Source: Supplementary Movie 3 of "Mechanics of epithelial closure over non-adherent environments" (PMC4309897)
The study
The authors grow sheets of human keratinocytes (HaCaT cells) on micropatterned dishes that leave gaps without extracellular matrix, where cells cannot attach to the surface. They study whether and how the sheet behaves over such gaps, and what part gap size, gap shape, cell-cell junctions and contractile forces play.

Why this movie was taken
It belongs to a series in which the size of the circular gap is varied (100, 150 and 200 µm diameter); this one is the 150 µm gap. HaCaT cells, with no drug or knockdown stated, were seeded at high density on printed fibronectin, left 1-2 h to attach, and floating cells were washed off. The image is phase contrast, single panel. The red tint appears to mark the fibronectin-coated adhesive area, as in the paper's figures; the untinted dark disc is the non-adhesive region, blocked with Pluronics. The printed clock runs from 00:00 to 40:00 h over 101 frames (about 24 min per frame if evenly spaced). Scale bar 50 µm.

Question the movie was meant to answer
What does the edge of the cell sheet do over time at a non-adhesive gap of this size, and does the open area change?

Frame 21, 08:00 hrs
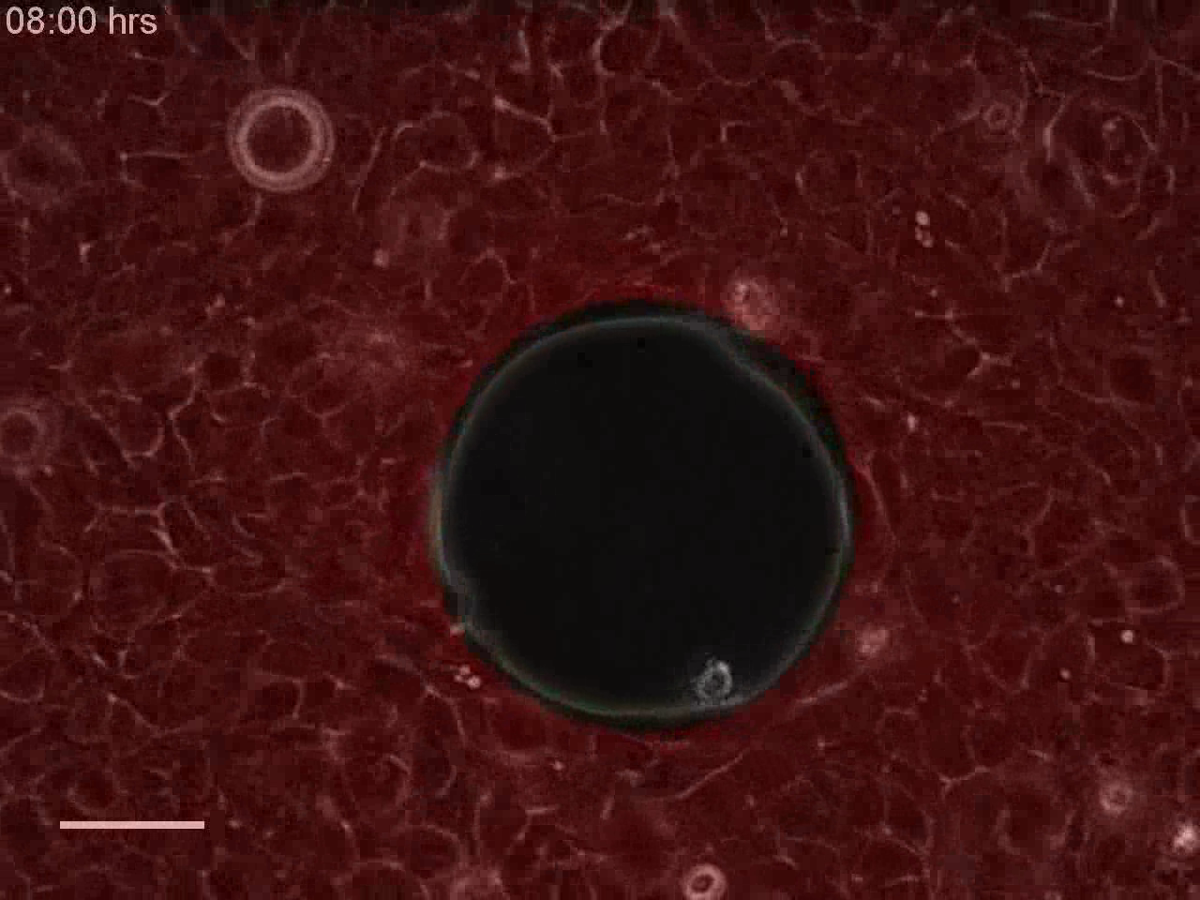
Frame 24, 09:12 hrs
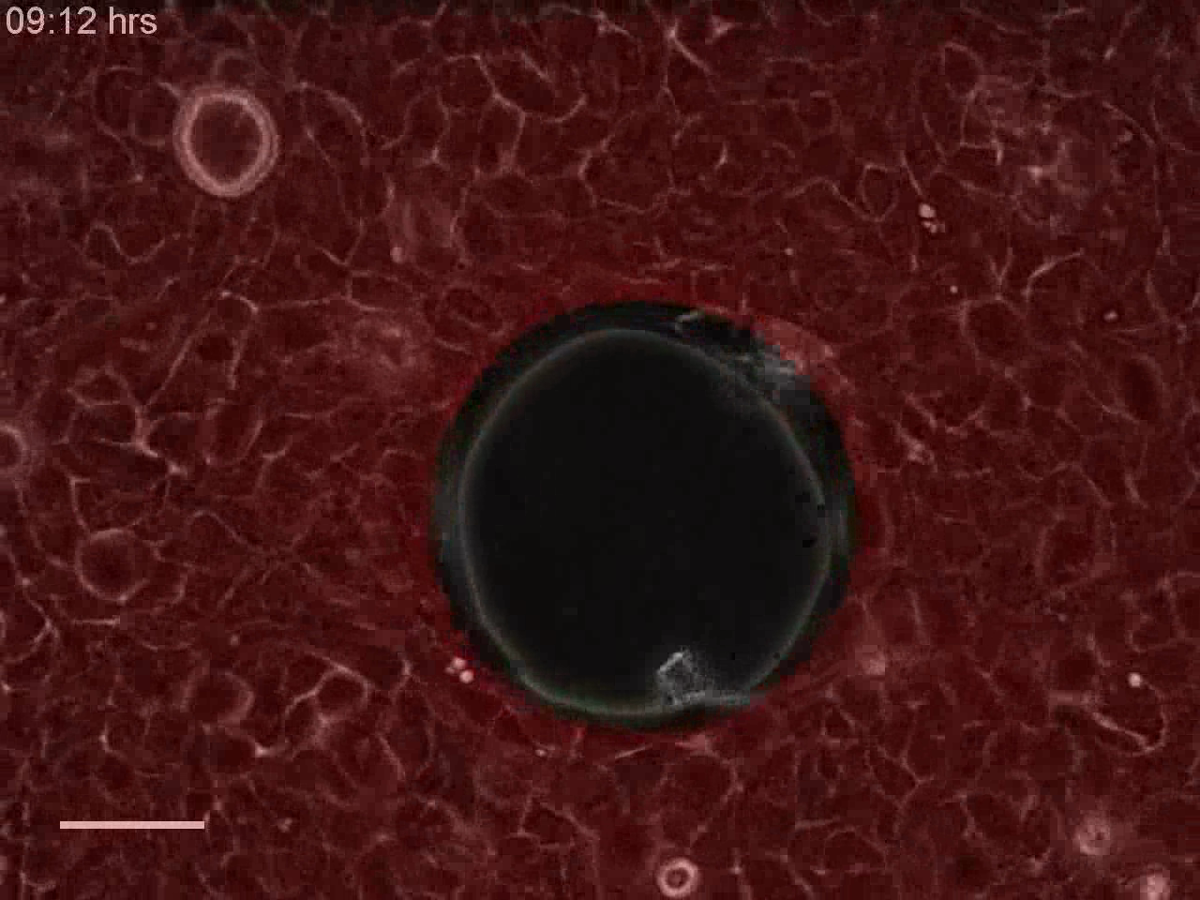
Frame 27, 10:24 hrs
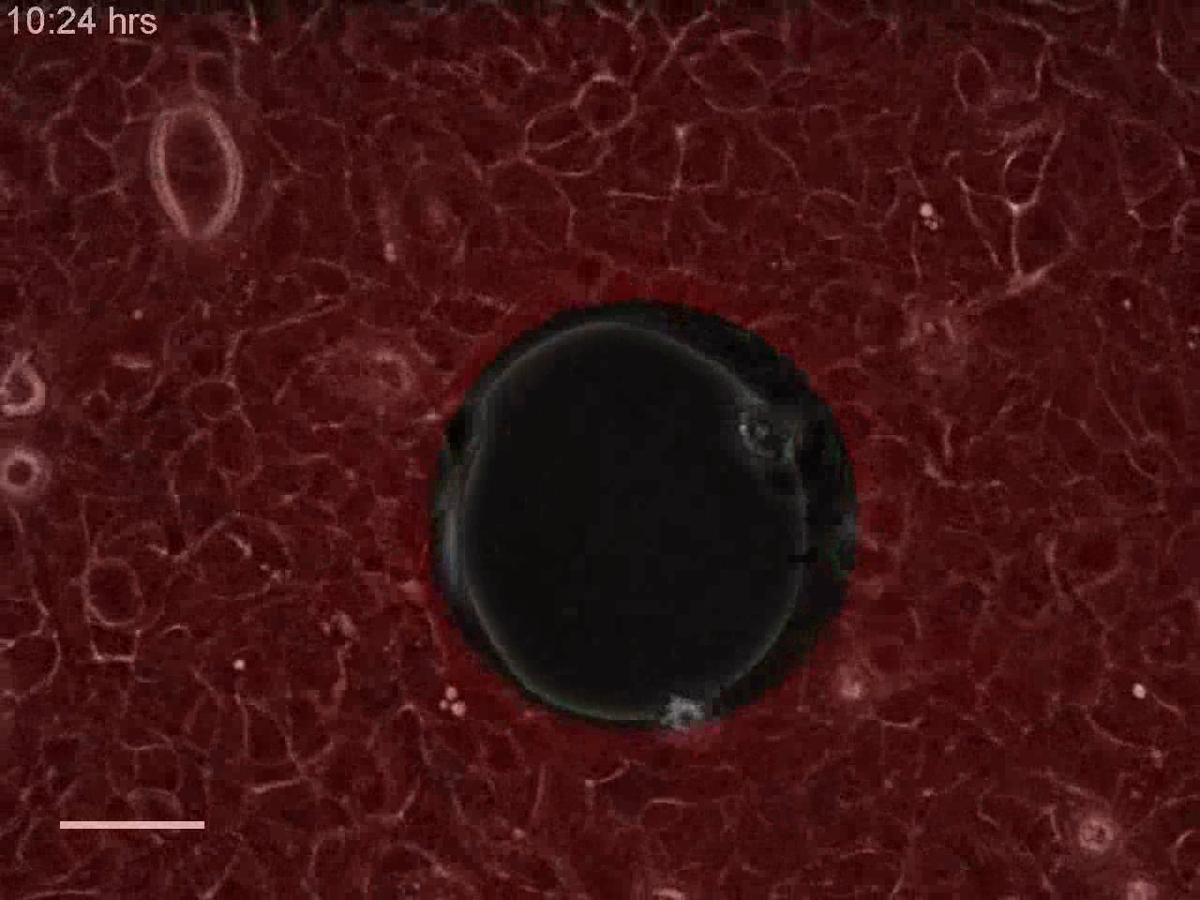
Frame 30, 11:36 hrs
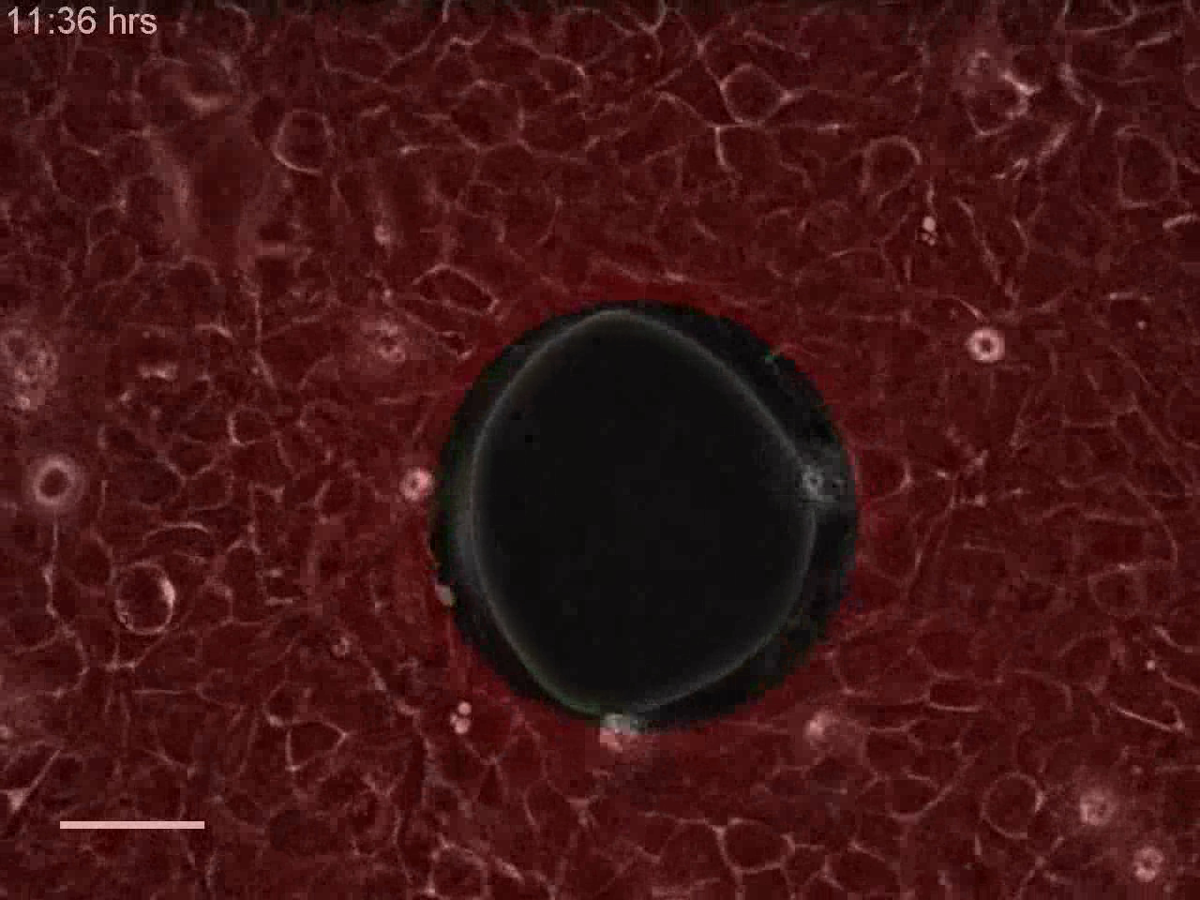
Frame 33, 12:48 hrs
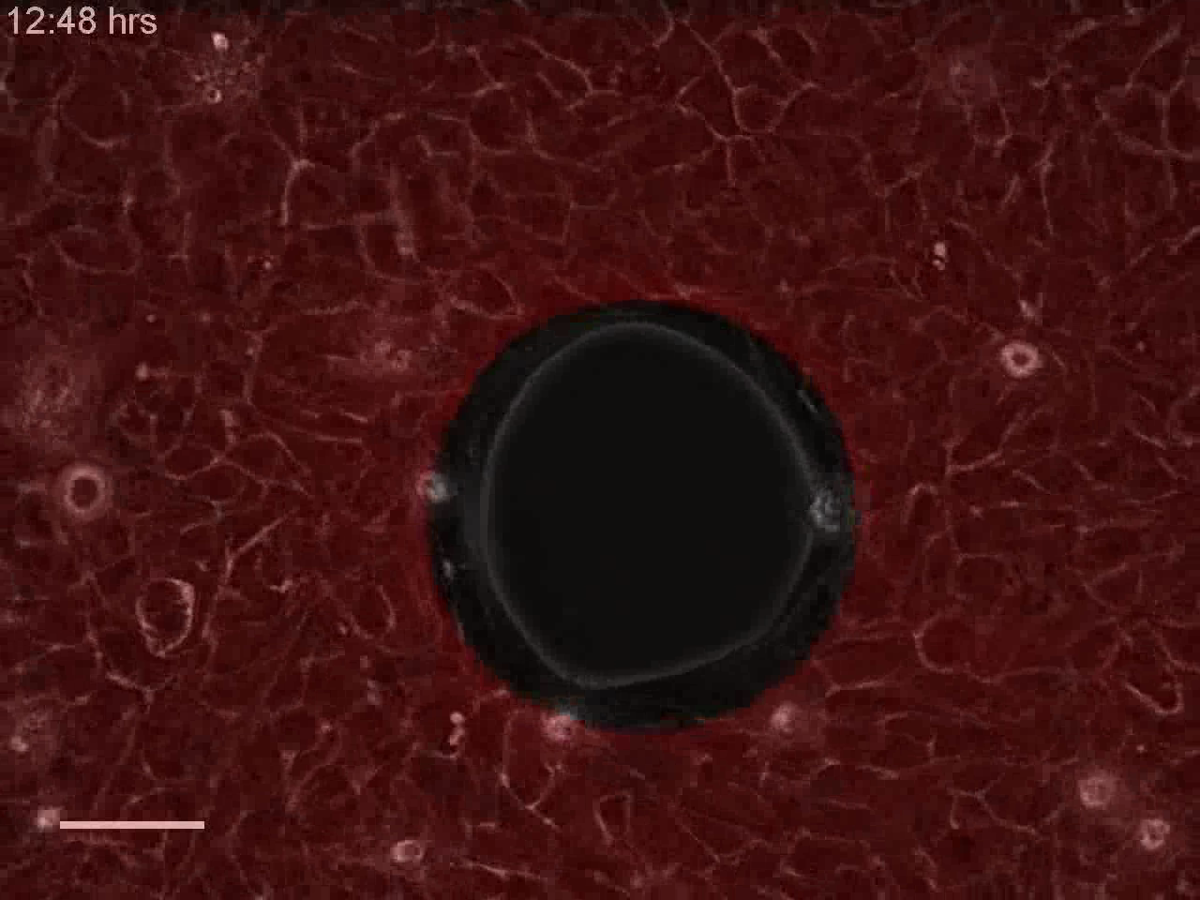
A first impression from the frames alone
One rim body slowly travels one way along the gap, reverses near 18 h, and reverses again near 31 h, close to the times when closure changes behaviour. Seen in frames: what appears to be one body drifts along the lower-right rim toward the bottom from about 06:48 to 18:00, very roughly 70 µm. It then moves back up the right side until about 30:48, roughly 55-60 µm, and finally slides down slightly by 40:00. The first reversal falls near the local closure peak at 18:00, just before the margin relaxes. The second falls near the restart of closure. The notes report short pieces of this path but not the whole excursion. Inference: if the cells beneath carry it, the anchored sheet shears slowly along the rim, and changes in that shear may be linked to gain and loss of the margin. In other confined epithelia, slow collective back-and-forth flows are known. A loosely attached body can move by itself, so the link is tentative.

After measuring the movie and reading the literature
Debris rides a drifting cell sheet, then slides
One bright speck beside one hole moves about 66 µm one way and about 57 µm back; the cells beneath share much of the first leg, little of the return, and its motion shows no demonstrated link to how open the hole is.

What could not be tested comes first. There is one body, one gap and two turns; replicate 150 µm gaps and labelled nuclei are not available, so no claim about a link between rim flow and closure can be more than a coincidence count.

The path itself is real. The body goes from about 30 to 74 degrees around the gap by 17:36, returns to about 24 degrees by 31:12, then moves forward by about 10 degrees. The legs are about 66 and 57 µm, as the first reader estimated. The rim is fixed to a pixel. Identity holds to frame 94 by eye, with one 12 µm hop at frames 63-64 where the automatic tracker failed. After frame 95 two spots are present, so the last slide is unsafe.

The cells carry it only in part. Counting only image windows clear of the body, cells moved 30 µm while it moved 55, then 8 against 27 on the way back, then 3 against 36. Cell borders turn back near frame 45 with the body, but later run almost straight as it crosses them. Cell and body speeds still share direction late (r=0.83, p=0.019), while the early-only correlation misses significance (p=0.11), so the body is not fully decoupled. The suspended margin away from the body moved less than 5 µm during the late return, in a test weakened by the steady bright edge.

The link to closure is not supported. Both turns lie near an area change, and annulus flow correlates with area change over frames 18-101 (r=-0.50, p=0.04). That fades once the joint early phase is removed (p=0.36), body speed and area change are unrelated (p=0.31; detrended r=-0.01), and only one of two similar relaxations has a turn.

A side result: during first closure, 7 of 8 sectors moved clockwise, then the flow nearly stopped. Five other movies show local tangential flow, without a common handedness, and two have nearly as large a net swing. Ordinary swirling that slows as the sheet crowds is the likely reading (inference), of the kind described in PMC7075903.

The source paper plots fluctuating perimeters and tangential tractions, and models only radial motion. It does not describe tangential displacement or this body. Conclusion: a correctly seen path, partly a tracer of early flow, of low interest.

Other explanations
1. Rim shear gates gain and loss of margin (about 5%). For: 2 of 2 turns fall near an area change (frames 45-46 vs minimum at 47; 78-79 vs renewed closure near 80), and annulus flow vs area change gives r=-0.50, p=0.04 for frames 18-101. Against: -0.26, p=0.36 for 30-101; sector 0.15, p=0.57; body speed tests null; a relaxation without a turn. The decisive test, replicate gaps with labelled nuclei, cannot be run here.
2. Carried passively all the way, late on by the suspended margin (about 15%). For: same direction as cells late; the body sits on the margin after about frame 69. Against: attached cells moved 3 µm to its 36; margin strips away from the body at -20, 0, 70 and 90 deg moved -3.7, +0.9, -1.2 and +4.6 µm in frames 62-78. That margin test is weak: the steady bright edge ring can pull the match to zero, and only 10-14 of 16 pairs passed.
3. Different bodies before and after a turn (about 5% first turn, 10% second). Against: frame-by-frame continuity to 94, apart from the frame 63-64 jump.
4. Stage drift (below 2%): rim fixed to 1 px. A far-field tissue drift of about 12 µm in y exists, but a uniform drift does not give one-way circulation.

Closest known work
Nearest opened: PMC7075903 (keyword passages): swirl-like motion correlated over ten or more cell sizes in confluent corneal epithelial sheets. Same: collective swirls in a confluent sheet. Differs: no hole. Left as new: only that one such swirl ran past a non-adherent gap and carried a speck.
PMC4309897 (opened): same movie; perimeter fluctuation and tangential tractions, no tangential displacement.
PMC4510701 (keyword passages): tangential adhesions and force dipoles at negatively curved edges; rim flow not in those passages.
PMC4686989 (keyword passages): simulated rotation in circles and annuli, reversing after synchronous division in almost 60% of 200 runs; closed confinement, not a wide sheet.
PMC9943890 (search opening only): rotation of freely expanding T84 colonies.

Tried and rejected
First area segmentation leaked after about frame 84; replaced by contour tracing checked by eye. Automatic body tracker lost the body at frames 63-64. PIV passed a synthetic shift test; 19% of vectors rejected in frames 18-46, 1-2% later. Body-containing PIV replaced by body-free windows; correlation fell from 0.81 to 0.75. Margin strip test passed a synthetic 2 deg shift but is weak on real data. Common handedness across movies rejected. Lagged body-area correlation, run in a check's successor, has no distinct peak; it ranges -0.42 to 0.18.

